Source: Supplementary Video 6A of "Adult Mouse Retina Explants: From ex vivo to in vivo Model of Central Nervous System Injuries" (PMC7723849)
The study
The authors culture pieces of adult mouse retina, from which retinal ganglion cell axons grow onto a coated glass surface, and use them to study axon growth, growth cones, organelle transport and laser injury of single axons.

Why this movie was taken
It is the uninjured condition for the mitochondrial transport analysis; the same kind of recording was made after a laser cut. The explants come from PTEN-floxed mice given AAV2-Cre in the eye to delete PTEN, and are filmed after about 2 weeks in culture. Red is MitoTracker Red, a live dye that accumulates in active mitochondria. Single panel, spinning disk confocal, one axon; printed arrows mark the soma side (left) and the growth cone side (right). One image per second; the printed clock runs from 00:00 to 05:00 (min:s). Scale bar 10 µm.

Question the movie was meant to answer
How do mitochondria behave in an uncut adult axon over 5 min: do they move, and if so how many, in which direction and how fast?

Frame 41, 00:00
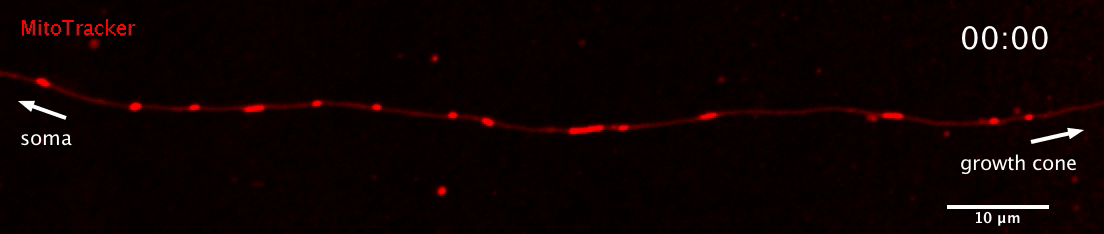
A retinal ganglion cell axon supplies its distant growth cone from the soma, and it places mitochondria along the way to make ATP and buffer calcium locally. In axons generally, microtubules point their plus ends away from the soma, so kinesin-1, coupled through Miro and TRAK adaptors, carries mitochondria outward, while dynein-dynactin brings them back. Syntaphilin and actin-based tethers hold others in place, and in mature neurons the stationary pool is more than two-thirds (PMC10296243). PTEN deletion raises PI3K-mTOR signalling and growth capacity. In cortical neurons that lack both PTEN and SOCS3, motile mitochondria spend more time moving, but the share that is motile does not grow (PMC5604968); whether PTEN loss alters transport here cannot be judged without a PTEN-intact control.

At the start, the uncut axon is a continuous, thin process without breaks along about 110 µm. It holds roughly 14 discrete bright mitochondria, from near-round organelles about 1 µm long to a rod of about 3.5 µm. Their MitoTracker accumulation suggests they are polarised. They are spread unevenly, some a few micrometres apart and one stretch toward the growth cone without a bright mitochondrion for about 16 µm. The fainter signal between them is probably dye in axoplasm or membrane, and a few dimmer patches within it could be small mitochondria or other dye-labelled organelles. The spots clearly off the axon are not its mitochondria.

One frame cannot separate anchored from travelling organelles; the next five minutes will test how many move, which way and how fast.

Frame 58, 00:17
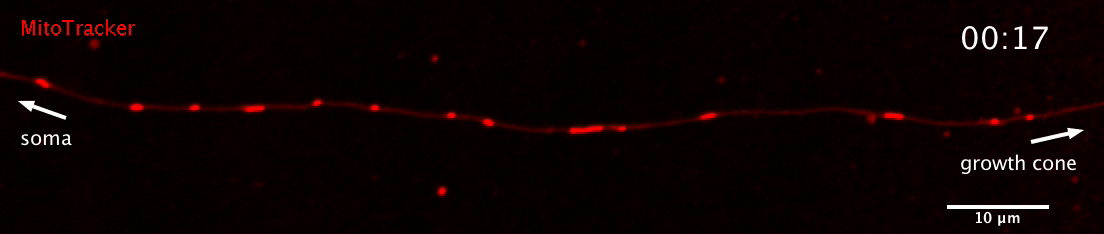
All of the roughly 14 bright mitochondria stay parked over these 17 s. Each keeps its place and order along the axon, and no bright one enters from the soma or growth cone side. In other axons, motor-driven mitochondria run at about 0.3-1 µm/s, so even one slow runner would have covered about 5 µm. Here the shifts are at most about 0.2 µm from start to end, some toward the soma and others toward the growth cone, while the off-axon spots hold still. The second mitochondrion from the soma moves most: it slips about 0.2 µm toward the soma, then springs back about 0.3 µm toward the growth cone within some 4 s. Such small, reversing displacements fit jitter on a tether better than directed transport.

The faint signal between the mitochondria is less still. A few dim patches, probably small mitochondria or other dye-labelled organelles, creep about 2-3 µm toward the soma, one of them at the far end of the long stretch that holds no bright mitochondrion. At about 0.15 µm/s they are slow for motor transport.

Anchoring, perhaps through syntaphilin or actin, probably holds the bright mitochondria, but organelles merely pausing between runs would look the same over so short a time. They are too bright on this display to tell whether their dye is steady, and the faint shaft signal already falls by about 15-20%.

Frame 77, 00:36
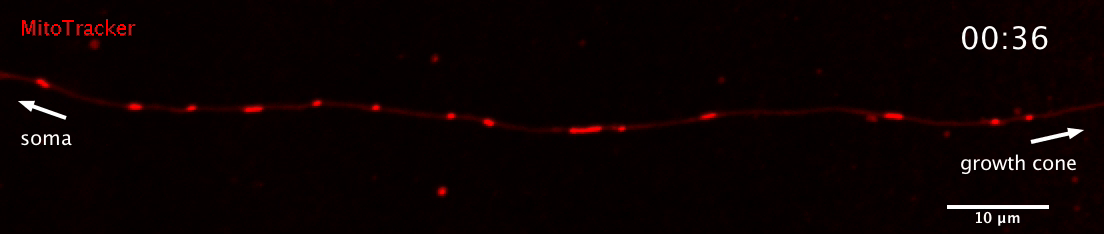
The axon still keeps its bright mitochondria parked, but a small dim organelle moves between them. It lies just on the soma side of the mitochondrion that borders the long stretch without bright ones. There it advances about 1.5 µm toward the growth cone, slips back about half a micrometre near 00:30, then moves forward again to stop beside that mitochondrion. A fainter one creeps several micrometres into the long stretch at about 0.2 µm/s, also toward the growth cone. Such slow, halting movement could come from opposing motors on a small mitochondrion or on another dye-labelled organelle; the dye alone does not say which.

All of the roughly 14 bright mitochondria keep their order, and no bright one enters from either side. Even at 0.3 µm/s, a sustained run would by now have covered about 10 µm, so brief pauses are a less likely explanation for the whole population, though longer pauses remain possible. The second and third mitochondria from the soma end about 0.15-0.2 µm closer to it and the fourth about 0.1 µm, while the sixth moves about 0.1 µm the other way. The second makes most of its shift in the last few seconds, so this is not a steady dynein-driven run. A little give in a tether, or slight local movement of the shaft, would explain it, close to the measurement limit.

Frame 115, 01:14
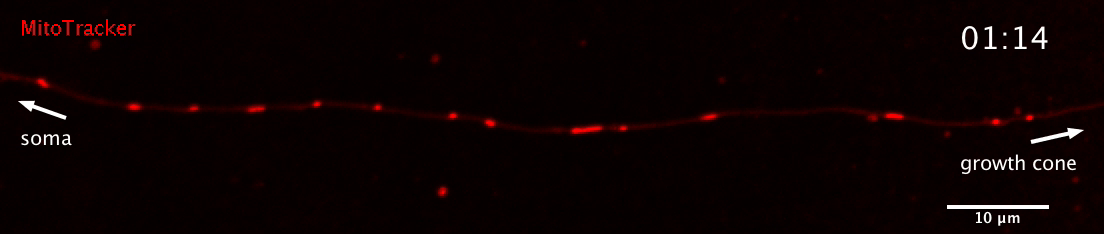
The axon still holds its bright mitochondria in place, and 74 s have now passed without a directed run by any of them. The small dim organelle that had stopped beside the mitochondrion at the soma end of the long stretch stays there for a few seconds. It then moves back toward the soma by about 3 µm at roughly 0.2 µm/s, and fades from view near 00:58. Its reversal suggests that motors of both directions can act on it, though diffusion along the axon would also allow it.

All of the roughly 14 bright mitochondria keep their order, and no bright one enters from either side. Even at 0.3 µm/s, a sustained run would by now have covered about 22 µm, so anchoring of most becomes more likely.

Several mitochondria, from the fourth to the eighth, end about 0.1-0.2 µm nearer the growth cone, although the fifth first goes out and then returns. The second moves about 0.15 µm the opposite way. Neighbours therefore do not shift as one block, and the reversals argue against slow directed transport. They fit organelles that give a little on tethers, or local stretching of the shaft, close to the measurement limit.

The faint shaft signal has now dropped to little more than half its starting level, and the dimmer mitochondria have faded too. Bleaching could explain this, but slight defocus or loss of dye could contribute. The axon stays continuous, without beading that might suggest stress.

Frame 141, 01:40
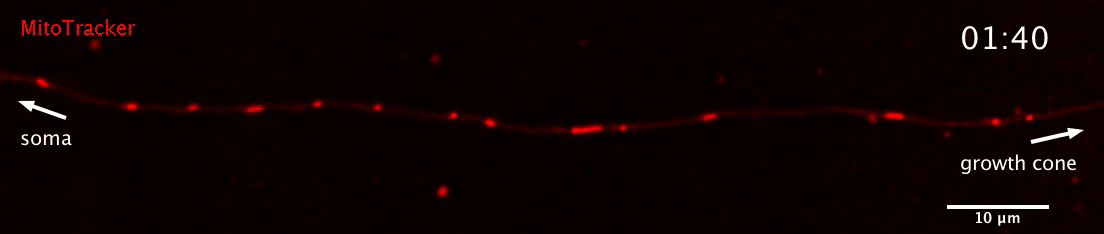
The axon keeps its mitochondria parked, and 100 s have now passed without a directed run by a bright one. All of the roughly 14 hold their order, and no bright one enters from the soma or growth cone side. The two nearest the growth cone do not measurably shift. A sustained run at only 0.3 µm/s would by now have covered about 30 µm, so long-lived anchoring is the likeliest state for most of them, though the frames do not show which tether holds them. Early in this interval a dim organelle on the soma side of the rod may still creep about 2 µm toward the growth cone, after which no faint mover stands out. As the dye signal has fallen, the faintest ones would now be harder to see.

The second mitochondrion from the soma creeps about 0.2 µm toward it, and the third and fourth follow by only about 0.1 µm. The second and third have tended to shift the same way, whereas the sixth to eighth have more often gone the other way. That slightly favours local give in the shaft or its cytoskeleton over each organelle slipping on its own tether, but the shifts remain close to the measurement limit.

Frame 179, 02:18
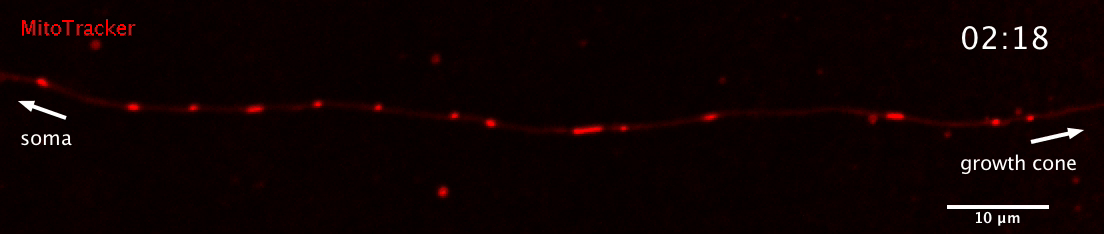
The axon still holds all of its roughly 14 bright mitochondria in place, and 138 s have now passed without a directed run by any of them. No bright one enters from the soma or growth cone side and none crosses the long stretch, which even a 0.3 µm/s mitochondrion would traverse in about a minute. Long-lived anchoring remains the likeliest state, although this short stretch of axon could still miss infrequent traffic.

No fission or fusion is evident. The long rod stays in one piece and its small neighbour on the growth cone side stays separate. The rod does look shorter, about 2.8 µm against 3.4 µm at the start, and a shallow dip in MitoTracker signal shows near its middle now that it is less overexposed. Its two halves stay together, so the dip may mark a narrow waist or two organelles lying end to end. Dimmer ends could make it look shorter without real compaction.

The second mitochondrion from the soma moves about 0.1 µm toward the growth cone, undoing part of its last shift. Several others move less than 0.1 µm the same way, as do the off-axon spots, so slight field drift contributes. The partial return again fits confinement rather than net transport.

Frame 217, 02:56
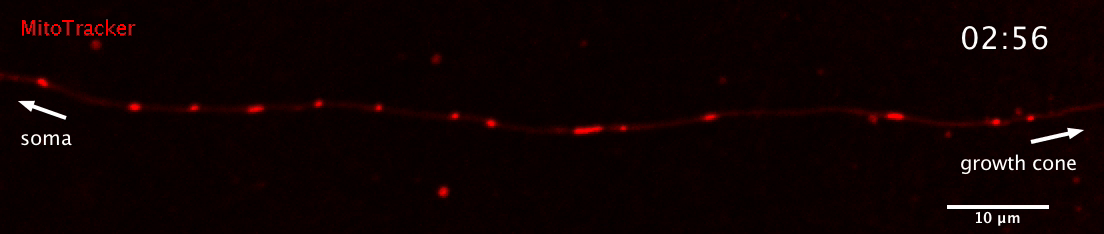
The axon still holds its roughly 14 bright mitochondria in place, so none has made a directed run in 176 s. A sustained run at only 0.3 µm/s would by now have covered about 53 µm, nearly half of this stretch. No bright one enters from the soma or growth cone side, and the two nearest the growth cone keep their spacing of about 3.5 µm, which further supports long-lived anchoring.

The second mitochondrion from the soma ends about 0.1 µm nearer the growth cone, continuing its return. Most others move less than 0.1 µm the same way and off-axon spots shift slightly too, so part of this is field drift rather than kinesin-driven movement.

Zero movers among 14 does not mean that transport is switched off. If about one mitochondrion in ten were mobile, a sample this small would often contain none. The MitoTracker signal no longer helps much in explaining the stillness. The dimmer mitochondria have lost at least about a fifth of it since the start and the shaft about half, mostly in the first minute or so. Bleaching is a likely cause, but some loss of membrane potential cannot be excluded. Since the mitochondria were already still before that fading, it cannot be what first stopped them.

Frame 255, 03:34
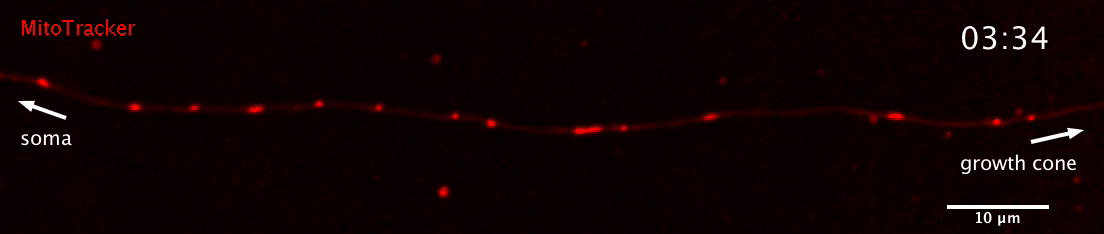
The axon keeps its roughly 14 mitochondria parked, so 214 s have now passed without a directed run, and no measurable shift exceeds about 0.1 µm in this interval. The small back-and-forth drift seen earlier in the group near the soma does not recur, which fits confinement rather than slow transport building up.

No mitochondrion passes through from either side. Even one running at 1 µm/s would need nearly two minutes to cross this stretch, so a bright traveller would be hard to miss. By simple counting, though, no entries in 214 s still allows a traffic of up to just under one mitochondrion per minute, so through-traffic is sparse here but not shown to be absent.

The long rod stays in one piece, and the axon remains continuous and unbeaded. Both fit a stable, uninjured axon whose mitochondria probably serve fixed local sites, although neither ATP nor calcium is measured here.

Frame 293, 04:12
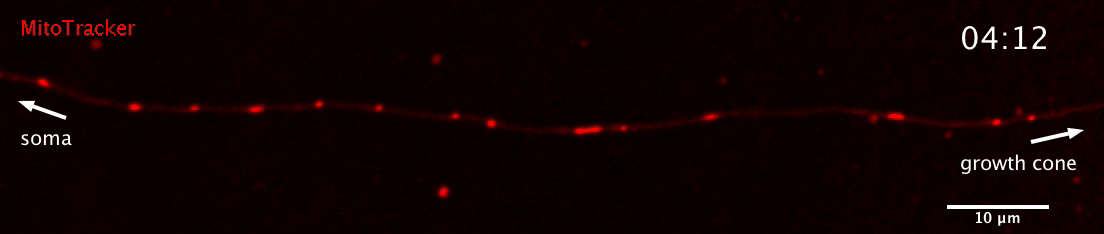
The axon still holds its roughly 14 mitochondria in place, and 252 s have now passed without a directed run by a bright one. None shifts measurably in this interval, including the two nearest the growth cone, and none enters from either side. A sustained run at only 0.3 µm/s would by now have covered about 76 µm. Long-lived anchoring therefore still fits best, while by simple counting zero movers among 14 still allows a mobile fraction of up to about one in five.

Photodamage is worth weighing here, because in other cells MitoTracker Red under strong illumination makes mitochondria swell and round up within a few hundred frames (PMC8161535). The mitochondria were already still in the first 17 s, so illumination during the movie did not gradually arrest them. An intact axon from the same study marked with the genetically encoded MitoDsRed also keeps its mitochondria in place for five minutes, so stillness does not require the dye. Here nothing fragments or beads, and the mitochondria do not widen as swelling would make them. The elongated ones do look shorter than at the start, however, and the dye has faded, so mild photodamage later in the movie cannot be excluded.

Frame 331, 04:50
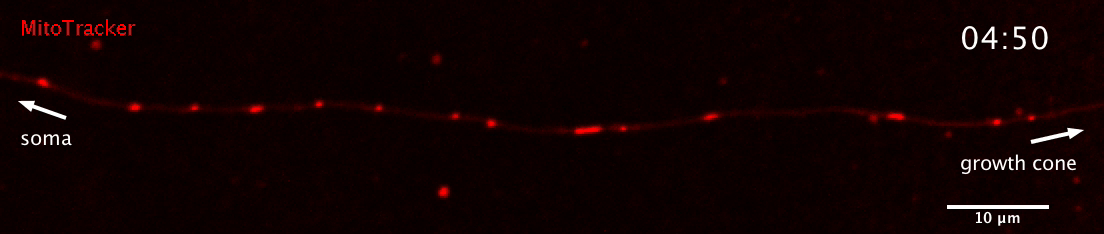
The axon keeps all of its roughly 14 mitochondria parked. None shifts measurably in this interval, none enters from either side, and no bright one crosses the long stretch. Over 290 s the count of bright movers is therefore zero, leaving no direction or speed to measure for them; only small, dim organelles crept along the shaft, and those were seen in the first 90 s or so. With no bright entries in that time, simple counting still allows about 0.6 passing mitochondria per minute.

The stillness also says something about the shaft. In growing chick sensory neurites, docked mitochondria are carried forward with the microtubules at about 18 µm/h, or 5 nm/s (PMC5544698), which would have moved these by about 1.5 µm. Here no bright mitochondrion has a net shift of more than about 0.2 µm after field drift, less than 1 nm/s. The shaft is thus probably anchored and stretches little, whatever its unseen growth cone is doing.

This continuous, unbeaded axon gives a stable uninjured reference, but one axon cannot set the usual mobile fraction or show what PTEN deletion does to it.

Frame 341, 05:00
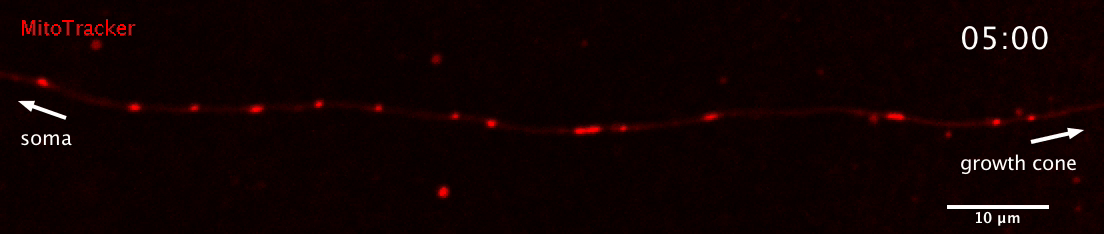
The axon ends the five minutes with all of its roughly 14 bright mitochondria still parked. In these last 10 s none shifts measurably, none enters from either side, and the pair nearest the growth cone holds its spacing. For bright mitochondria in this stretch the answer is zero movers in 300 s, with no direction or speed to report, and long-lived anchoring remains the best explanation.

The long rod again shows the shallow dip in MitoTracker signal near its middle that has come and go since about 01:00. Its two halves have not moved apart and the dip is only a little larger than frame-to-frame flicker, so it is not evidence of fission. Two mitochondria lying end to end, too close to resolve clearly, could also give this pattern.

The axon remains continuous and unbeaded to the end. With this baseline, long directed runs or fragmentation in a comparable recording after a cut would stand out. Signal loss would need more care, because MitoTracker also fades and the elongated mitochondria look shorter in this uncut axon. More intact axons are needed to know how typical the stillness is.

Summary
A retinal ganglion cell axon generally distributes mitochondria with kinesin outward and dynein inward along microtubules, and anchors hold organelles where ATP and calcium buffering are needed. Here the anchored state appears to prevail. At 00:00, about 14 bright mitochondria lie along about 110 µm of continuous, uncut axon, and all keep their order to 05:00. Up to about 02:20, several shift back and forth by 0.1-0.3 µm, the second from the soma most, over a range of about half a micrometre. This fits confined movement on tethers or a yielding shaft. Later shifts are smaller and mostly shared with off-axon spots, as field drift would produce. No bright mitochondrion enters or crosses the 16 µm stretch that lacks one. In the first 90 s, a few small dim organelles, possibly small mitochondria, creep 2-6 µm in either direction at about 0.1-0.3 µm/s, one of them reversing. Fission and fusion are not evident, and the axon never beads. MitoTracker remains in every mitochondrion but fades, and the shaft loses about half its signal, mostly in the first minute or so. The stillness precedes this, so fading did not cause it, though retained dye is only a rough guide to potential.

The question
In this stretch, none of about 14 bright mitochondria makes a directed run in 300 s, so they give no direction or transport speed to report. They keep the same order and nearly the same spacing from 00:00 to 05:00; a sustained 0.3 µm/s run would have covered 90 µm. The early dim organelles show that slow, halting movement is possible in this axon, but the dye alone cannot establish that they are mitochondria. The movie answers clearly for bright mitochondria here, but only partly for adult axons. Zero of 14 still allows roughly one in five to be mobile, and no bright entries still allow about 0.6 passages per minute. Effects of PTEN deletion, dye or culture cannot be separated, although an intact MitoDsRed axon from the same study also keeps its mitochondria in place.

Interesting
First, the second to sixth mitochondria from the soma sit about 6 µm apart in four successive gaps, whereas other gaps range from about 3.5 to 18 µm between centres. Mitochondria are also evenly distributed in unmyelinated retinal ganglion cell axons in the mouse retina (PMC10002508), so regular docking sites or mutual spacing could explain this, but confidence is low because chance could too. Spacing statistics across many axons, with syntaphilin and presynaptic labels, would test it.

Second, the early shifts of the second and third mitochondria tend to go one way and those of the sixth to eighth the other. Local stretch and recoil of the shaft could do this; confidence is low. Co-imaging microtubules and beads attached to the axon, then perturbing actin or myosin II, would separate it from independent tether slack.

Third, several elongated mitochondria look shorter at the end than at 00:00: the rod goes from about 3.4 to 2.5 µm, with about half of the change by 01:14. Their width hardly changes, so swelling is not evident. Real compaction, perhaps from illumination, is possible, but overexposed organelles also look shorter as they dim, so bleaching remains at least as likely. A matrix-targeted fluorescent protein with super-resolution imaging would decide, and would show whether the rod is two organelles.

